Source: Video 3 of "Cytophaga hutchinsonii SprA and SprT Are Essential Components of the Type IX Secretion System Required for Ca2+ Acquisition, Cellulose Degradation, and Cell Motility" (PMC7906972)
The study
C. hutchinsonii is a rod-shaped, cellulose-digesting bacterium that glides over surfaces without flagella or type IV pili. The authors delete chu_0029 (sprA) or chu_2709 (sprT), genes similar in sequence to secretion system genes of Flavobacterium johnsoniae, and test growth, ion content, cellulose use, surface proteins and movement.

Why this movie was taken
It is one of three movies of individual cells on glass: wild type, sprA deletion and sprT deletion. This one is the sprT deletion mutant. Cells were grown on PY2T agar for about 4 days, suspended in Tris buffer with 8 mM CaCl2, put into a tunnel slide for 5 min, and filmed at the cover glass by phase contrast at 30°C. Single panel, no fluorescent marker. Frame interval and scale are not given; many frames are repeats.

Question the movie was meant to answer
How do individual cells lacking sprT behave on a glass surface, in attachment and in movement?

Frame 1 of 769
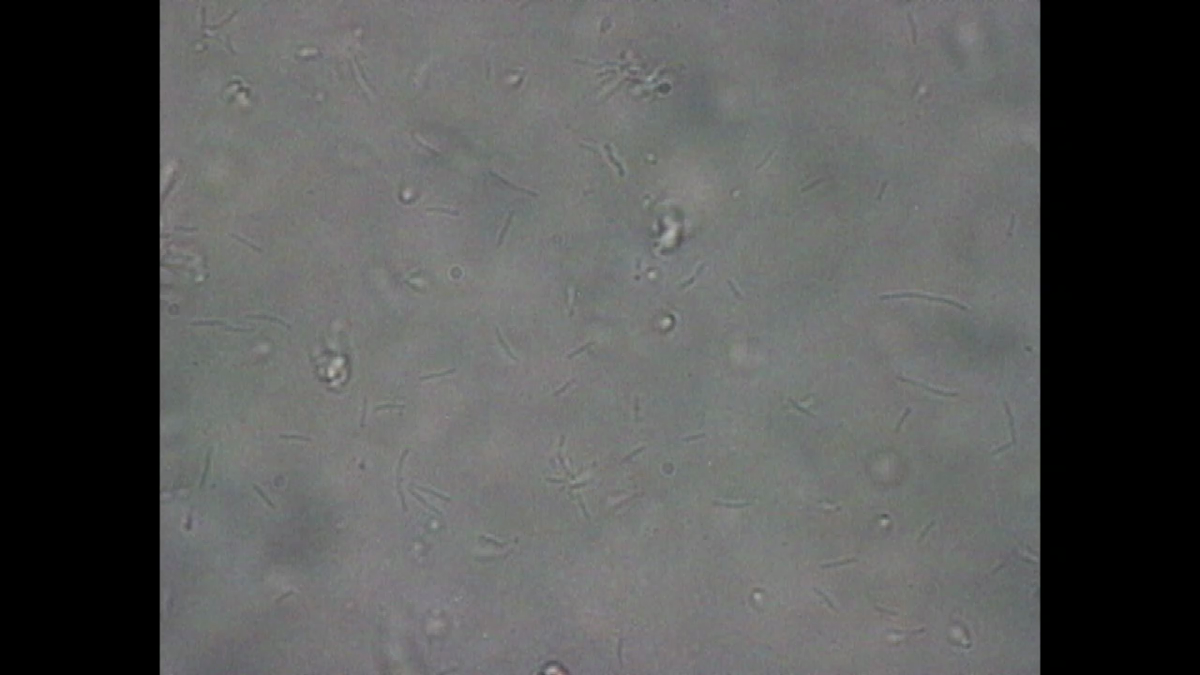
These are slender, flexible rods of *Cytophaga hutchinsonii* lacking *sprT*, settled at or near the cover glass. In the related *Flavobacterium johnsoniae*, the type IX secretion system carries proteins across the outer membrane, including adhesins such as SprB. A motor in the cell envelope, powered by the proton gradient, drives those adhesins along the cell surface; when they grip the glass, the cell body glides. *C. hutchinsonii* has a SprB relative but reportedly does not need it to glide, so other secreted adhesins may do that job (PMC8564354). The mutant could fail at either of two steps: holding the glass, or moving once held. The movie can separate these, because a firmly attached but stalled cell stays put, a loosely held one jiggles or drifts, and a glider travels along its long axis.

At the start, dozens of mutant cells lie in the focal plane as thin, dark rods, mostly single and pointing in all directions, so many cells have at least reached the glass. A few are much longer and gently curved, perhaps undivided cells or chains. Others meet in star-shaped clusters, suggesting that cells still stick to one another or to shared material. The bright round bodies could be spherical cells, tilted cells or debris; a few small dark rings belong to the optics. One frame cannot show whether any cell is attached or gliding.

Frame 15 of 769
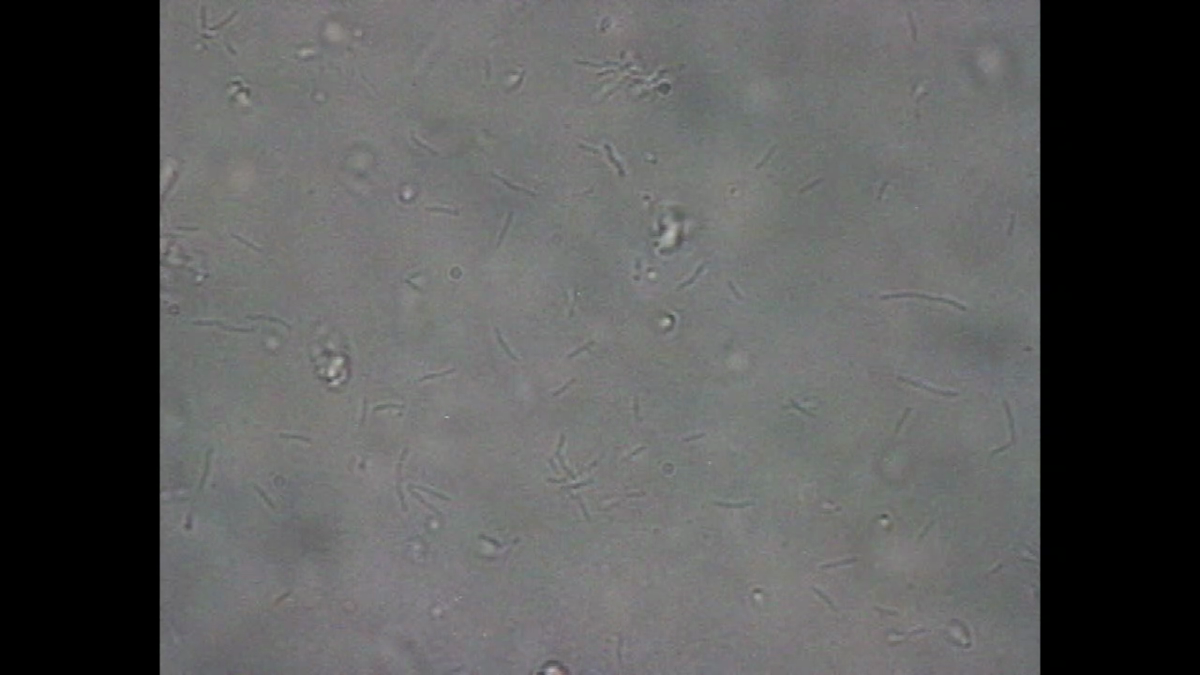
Most of the *sprT* mutant cells are holding onto the glass without gliding. Single rods, the long curved cells and the star-shaped clusters keep the same places and angles, and no cell clearly advances along its long axis. Several blurred bodies above the focal plane shift over the same interval, so the surrounding liquid is not still. Rods merely resting near the glass should drift or jitter too, which suggests that most are attached. At least one is less secure: a slender cell in the upper left fades, perhaps tilting out of focus.

This favours the second possibility, attachment without propulsion. Some surface material probably still binds glass without SprT, while the mobile adhesins that would couple the motor to the glass may be missing. The interval is short and of unknown duration, so slow or intermittent gliding is not excluded.

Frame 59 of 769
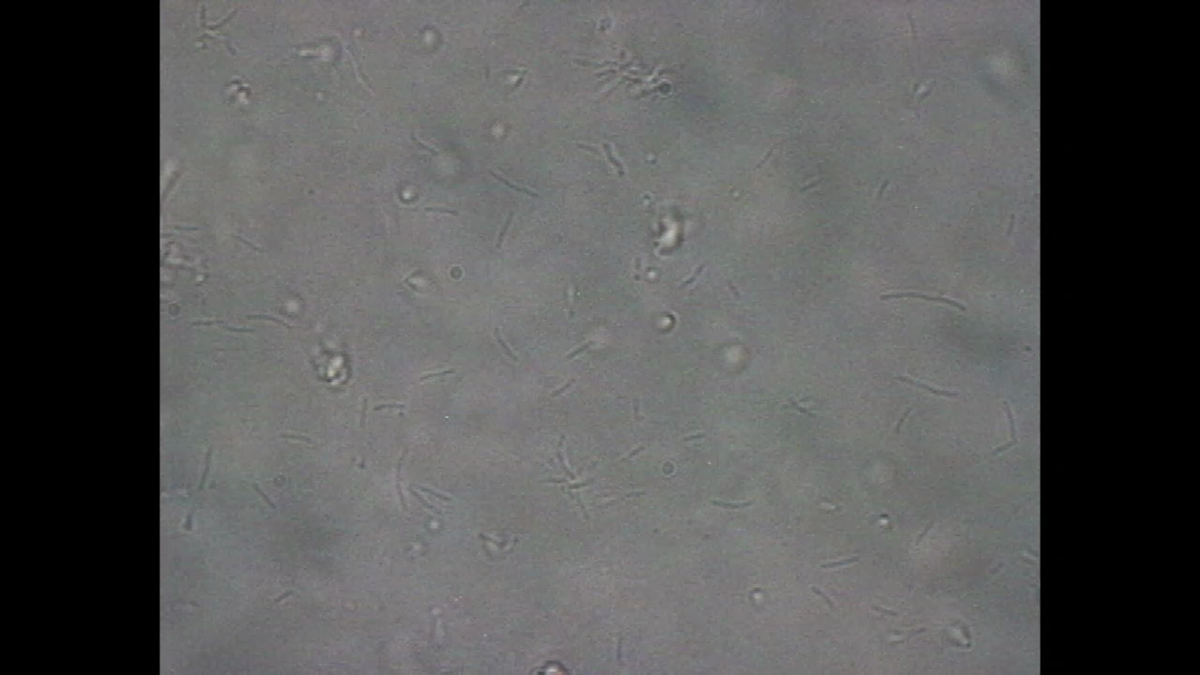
The *sprT* mutant cells remain held to the glass and still do not glide. Over a roughly threefold longer interval, the long curved rods, the bent pair near the right edge, most single cells, the small crossed group right of centre and the star-shaped clusters keep their positions and angles. Meanwhile, out-of-focus bodies in the liquid wander in different directions, so thermal motion or weak flow is acting nearby without dislodging the cells.

The slender upper-left cell is sharp again at about the same site. Its earlier fading was therefore probably a tilt away from the glass rather than release, as expected if only part of the cell is anchored.

This strengthens the case for adhesion without productive propulsion. Whether the motor is idle or simply lacks surface adhesins to pull on cannot be seen here, and very slow gliding remains possible.

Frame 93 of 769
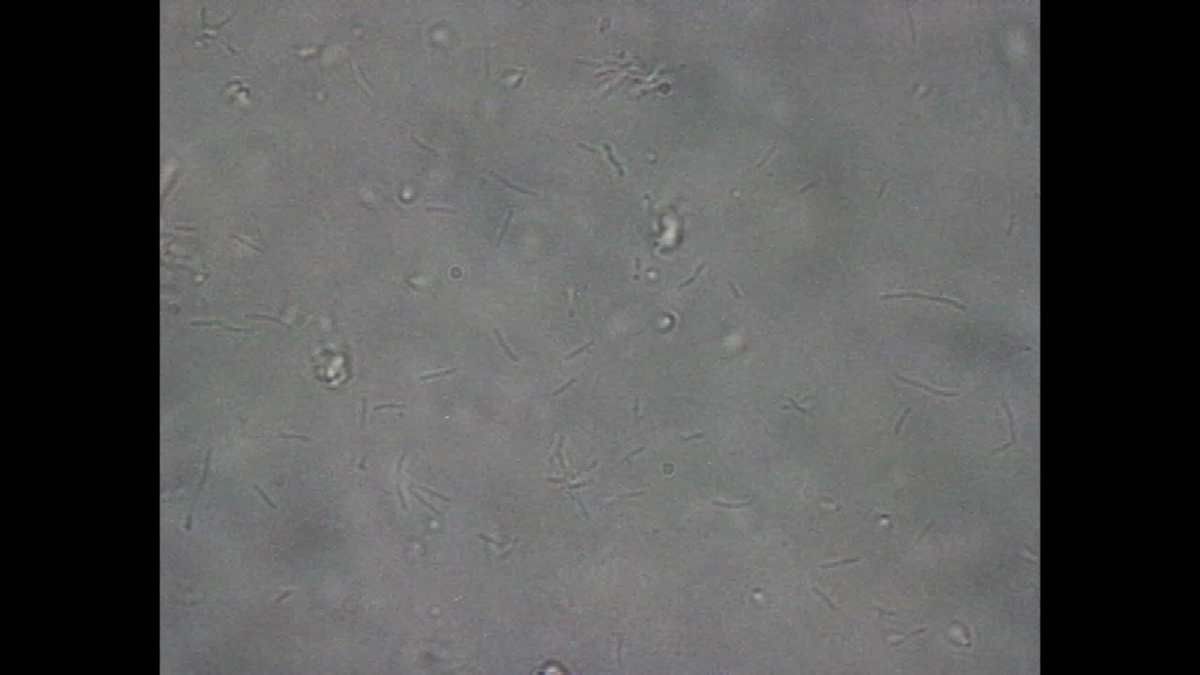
The *sprT* mutant cells stay fixed to the glass, with no clear gliding or net detachment. Short rods, the crossed group and the long curved cells alike keep their positions and angles, so failure to advance is not limited to unusually long or clustered cells. The blurred bodies above them continue to wander.

Most cells also do not pivot visibly. In *F. johnsoniae*, the gliding motor is rotary, and cells held at one point can spin. Rods that keep their angle here are therefore probably held at several points along their length, with no motor force reaching the glass, although brief movements between sampled frames could be missed.

The slender upper-left cell again loses contrast, mainly at its upper end, while its lower end stays sharp in the same place. This supports partial anchoring, with the free end tilting passively.

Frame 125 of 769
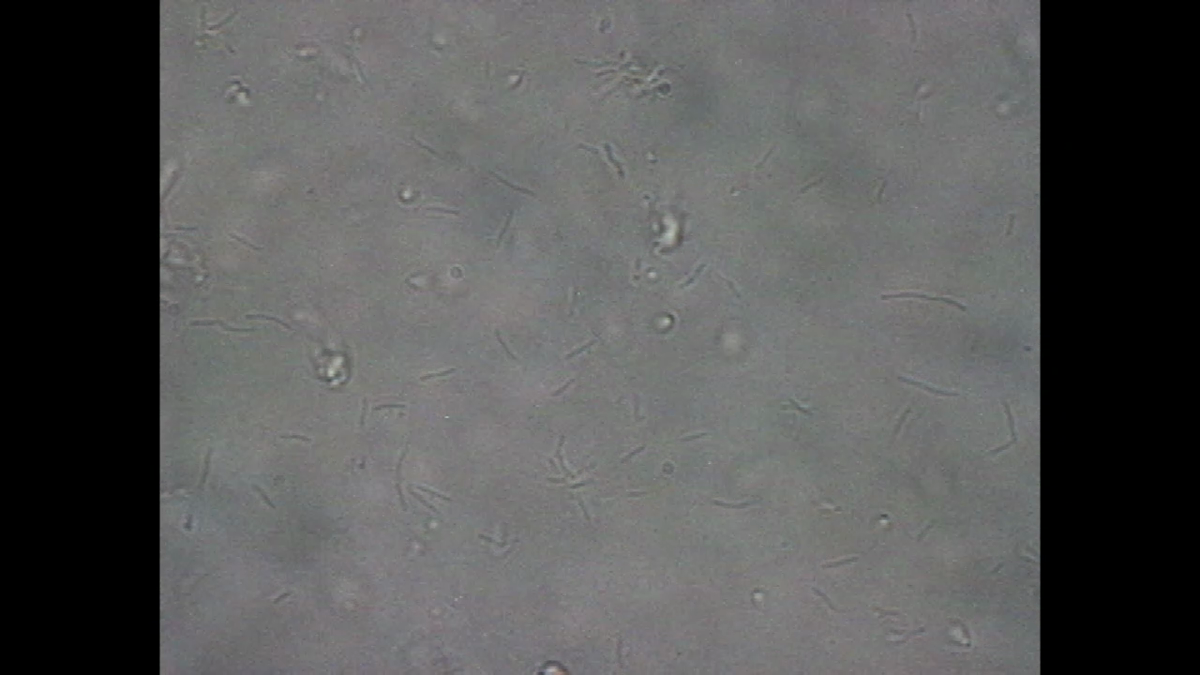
The *sprT* mutant population again stays on the glass without gliding. The long curved cells, the bent pair near the right edge, the crossed group, single short rods and the star-shaped clusters keep their places and angles, while blurred bodies appear and disappear in the liquid above. No cell makes a sustained advance along its axis, nor does any clearly reverse, so the defect looks like missing propulsion rather than a short pause in a few cells.

The slender upper-left cell is the clearest exception to firm hold. It fades early in the interval and is distinct again by its end, at the same site and angle. Neighbouring rods do not fade with it, so a focus change shared by the whole field cannot explain this; the cell probably tips away from the glass and settles back about a retained contact. Such a local, reversible change fits thermal motion better than motor-driven travel.

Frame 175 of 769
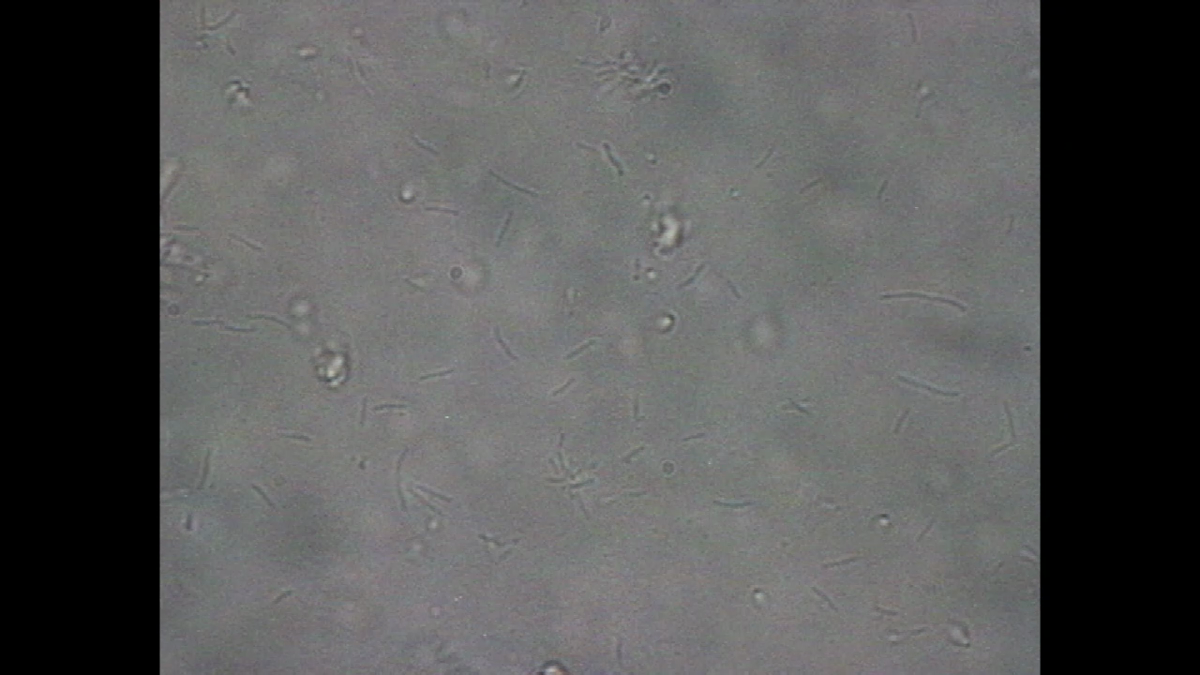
The *sprT* mutant cells still hold the glass without gliding. Single rods, long curved cells and clusters keep their places and angles throughout, with no visible back-and-forth run. One blurred body beside them drifts steadily rightward by about one short-rod length, and others near the left-hand cells come and go, so attachment, rather than still liquid, probably keeps the cells in place.

The small wedge-shaped body left of centre is less steady: late in the interval it loses most of its contrast and shows only as a thin, narrow outline at the same site. It is probably a cell, or a pair meeting at one end, tipping about a contact.

Immobility alone does not identify the fault, because cells with a collapsed proton gradient could also sit still. The companion wild-type movie helps: there, many rods travel well beyond their own length on glass. The stall here is thus not a general effect of the preparation, but it could still lie in the motor or in its adhesins.

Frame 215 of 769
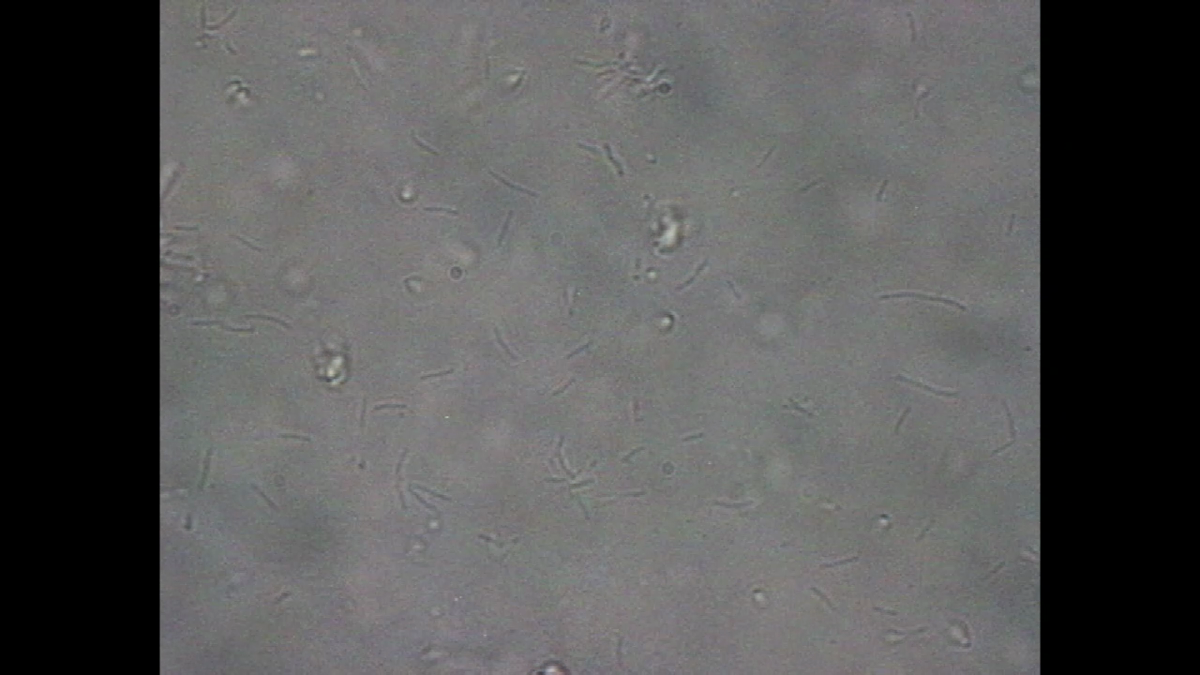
The *sprT* mutant cells remain attached and stationary. Single rods, long curved cells, the crossed group and the star-shaped clusters end the interval at the same sites and angles, with no intermediate run along the cell axis. A cell that glided out and came back would have had to do so between the sampled frames, which is unlikely across so many cells.

The remaining motion is local and looks passive. The small body left of centre changes from a narrow to a rounder, stronger outline in place, so it is probably rocking on a contact point. Rods around it keep their contrast, which points to movement of this one cell and not to a change of focus. Blurred bodies still wander above.

Even the clustered cells neither spread outward nor slide past one another, so they show no sign of propulsion against neighbours either.

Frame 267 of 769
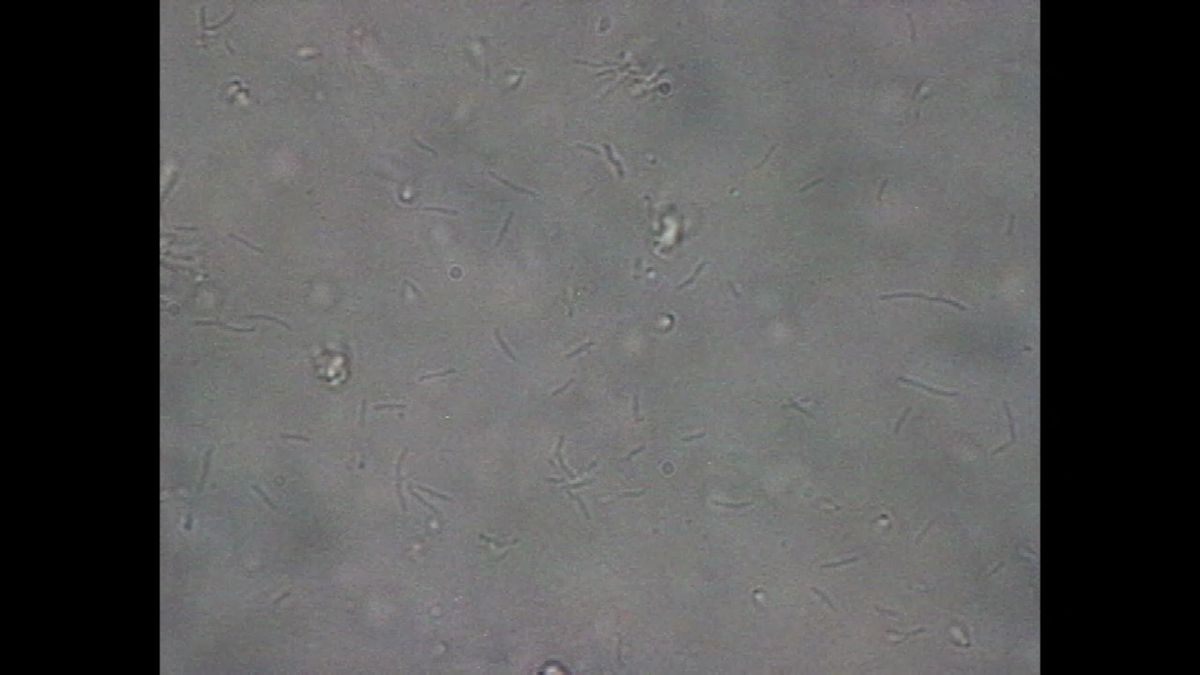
The *sprT* mutant cells still hold the glass without gliding: single rods, long curved cells, the crossed group and the central star-shaped cluster keep their places and angles.

The informative cell is the small body left of centre. It stays a compact wedge opening to one side for most of the interval, almost disappears for a moment, and then reappears as a wedge turned by roughly a quarter turn at nearly the same site. It is probably a cell, or a pair joined at one end, that tipped up on its contact and came down facing another way, so some of the rounded bodies may be tilted cells. A single turn without travel does not need a motor-driven stroke; thermal motion could flip a loosely held cell.

The slender upper-left cell has lost much of its contrast. It has returned from such fading before, so another tilt is likelier than release, but detachment is possible. Grip thus seems to vary between cells, while propulsion is absent in all those that can be followed.

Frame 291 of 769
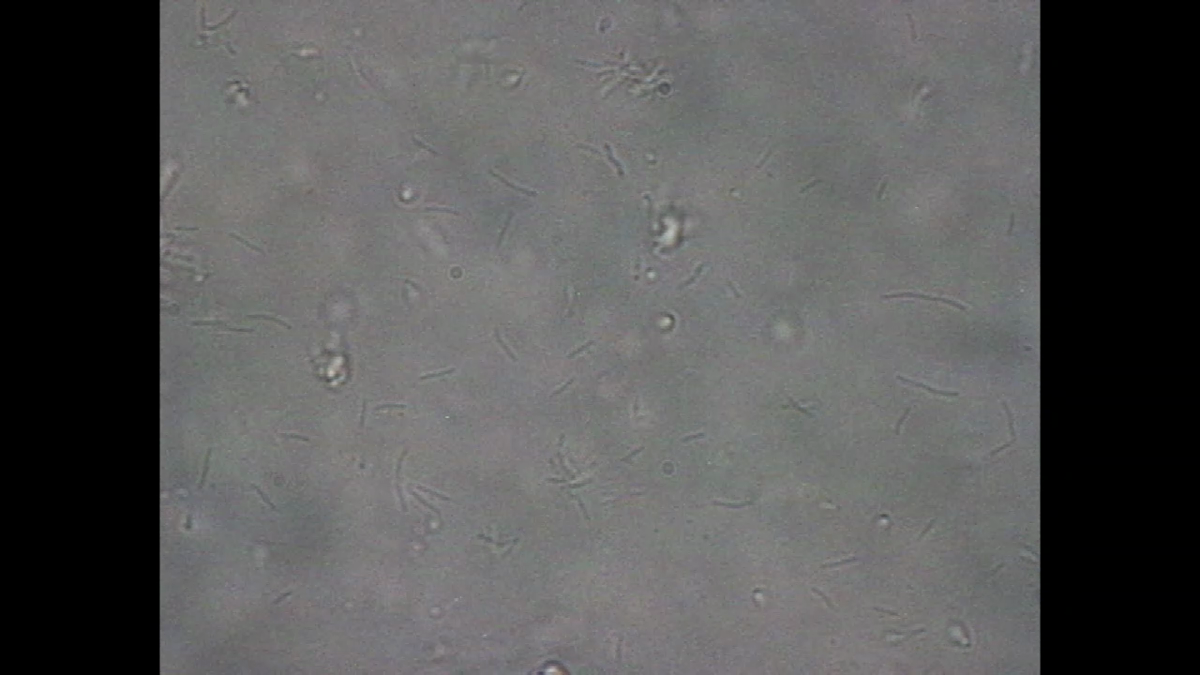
The *sprT* mutant cells still hold the glass without gliding. Single rods, the long curved cells, the crossed group and the star-shaped clusters keep their places and angles, and none makes a run along its axis.

The slender upper-left cell, which had faded, is visible again at its old site. This weakens the possibility of detachment and favours a cell anchored at one part while the rest tips in and out of focus.

The small wedge-shaped body left of centre sharpens but keeps the orientation it has just taken, so its turn was not a rocking movement that springs straight back. It has probably found a second resting position about the same contact.

One change reverses and the other does not, and neither carries the cell along the glass, so thermal movement about a weak contact explains both without any motor.

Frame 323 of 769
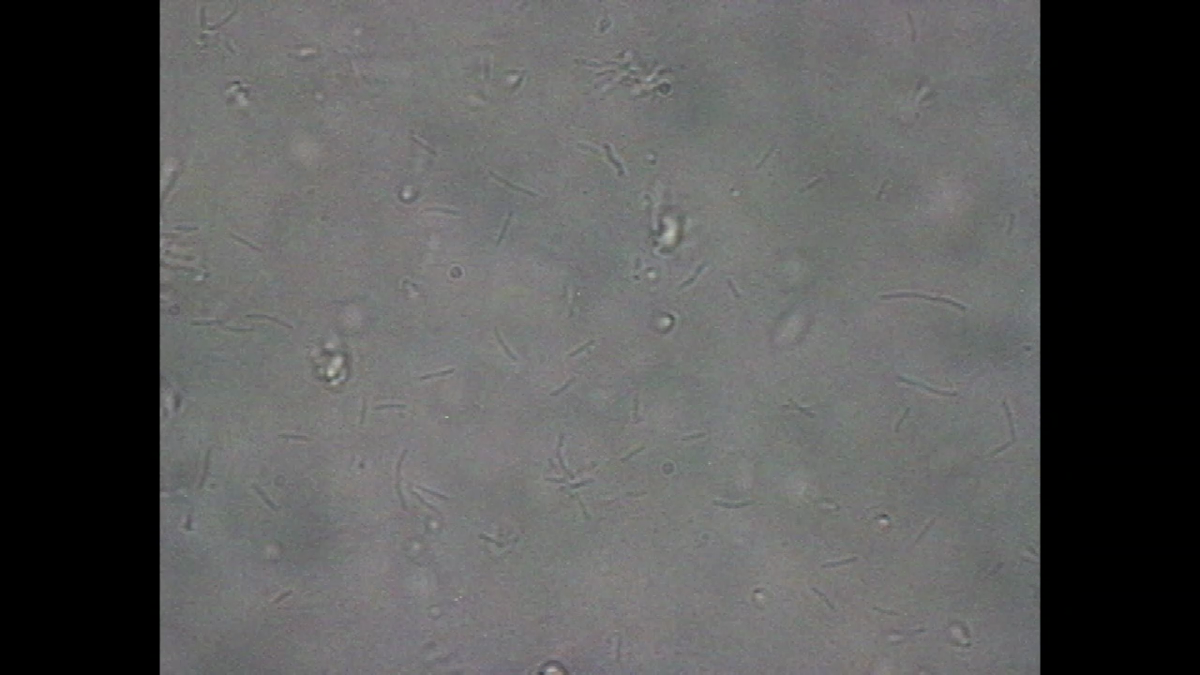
The *sprT* mutant cells on the glass still do not glide, and this interval gives a useful comparison with bodies in the liquid. The blurred body left of the upper long curved cell stays round at first, then fades and becomes an elongated, slanted shape at nearly the same site. It is probably a suspended cell turning from end-on to lengthwise, although a second body drifting into view is possible. Thermal motion or weak flow could turn a free cell this way. The long curved cells and most nearby short rods keep their angles over the same time, which supports real attachment, probably at more than one point.

New bodies also arrive. At the left edge, where no cell was visible before, a bright round body enters and then looks elongated, as a suspended cell would when it comes down near the glass and turns lengthwise. A pale, long, out-of-focus body also hangs above the small wedge-shaped body left of centre without disturbing it.

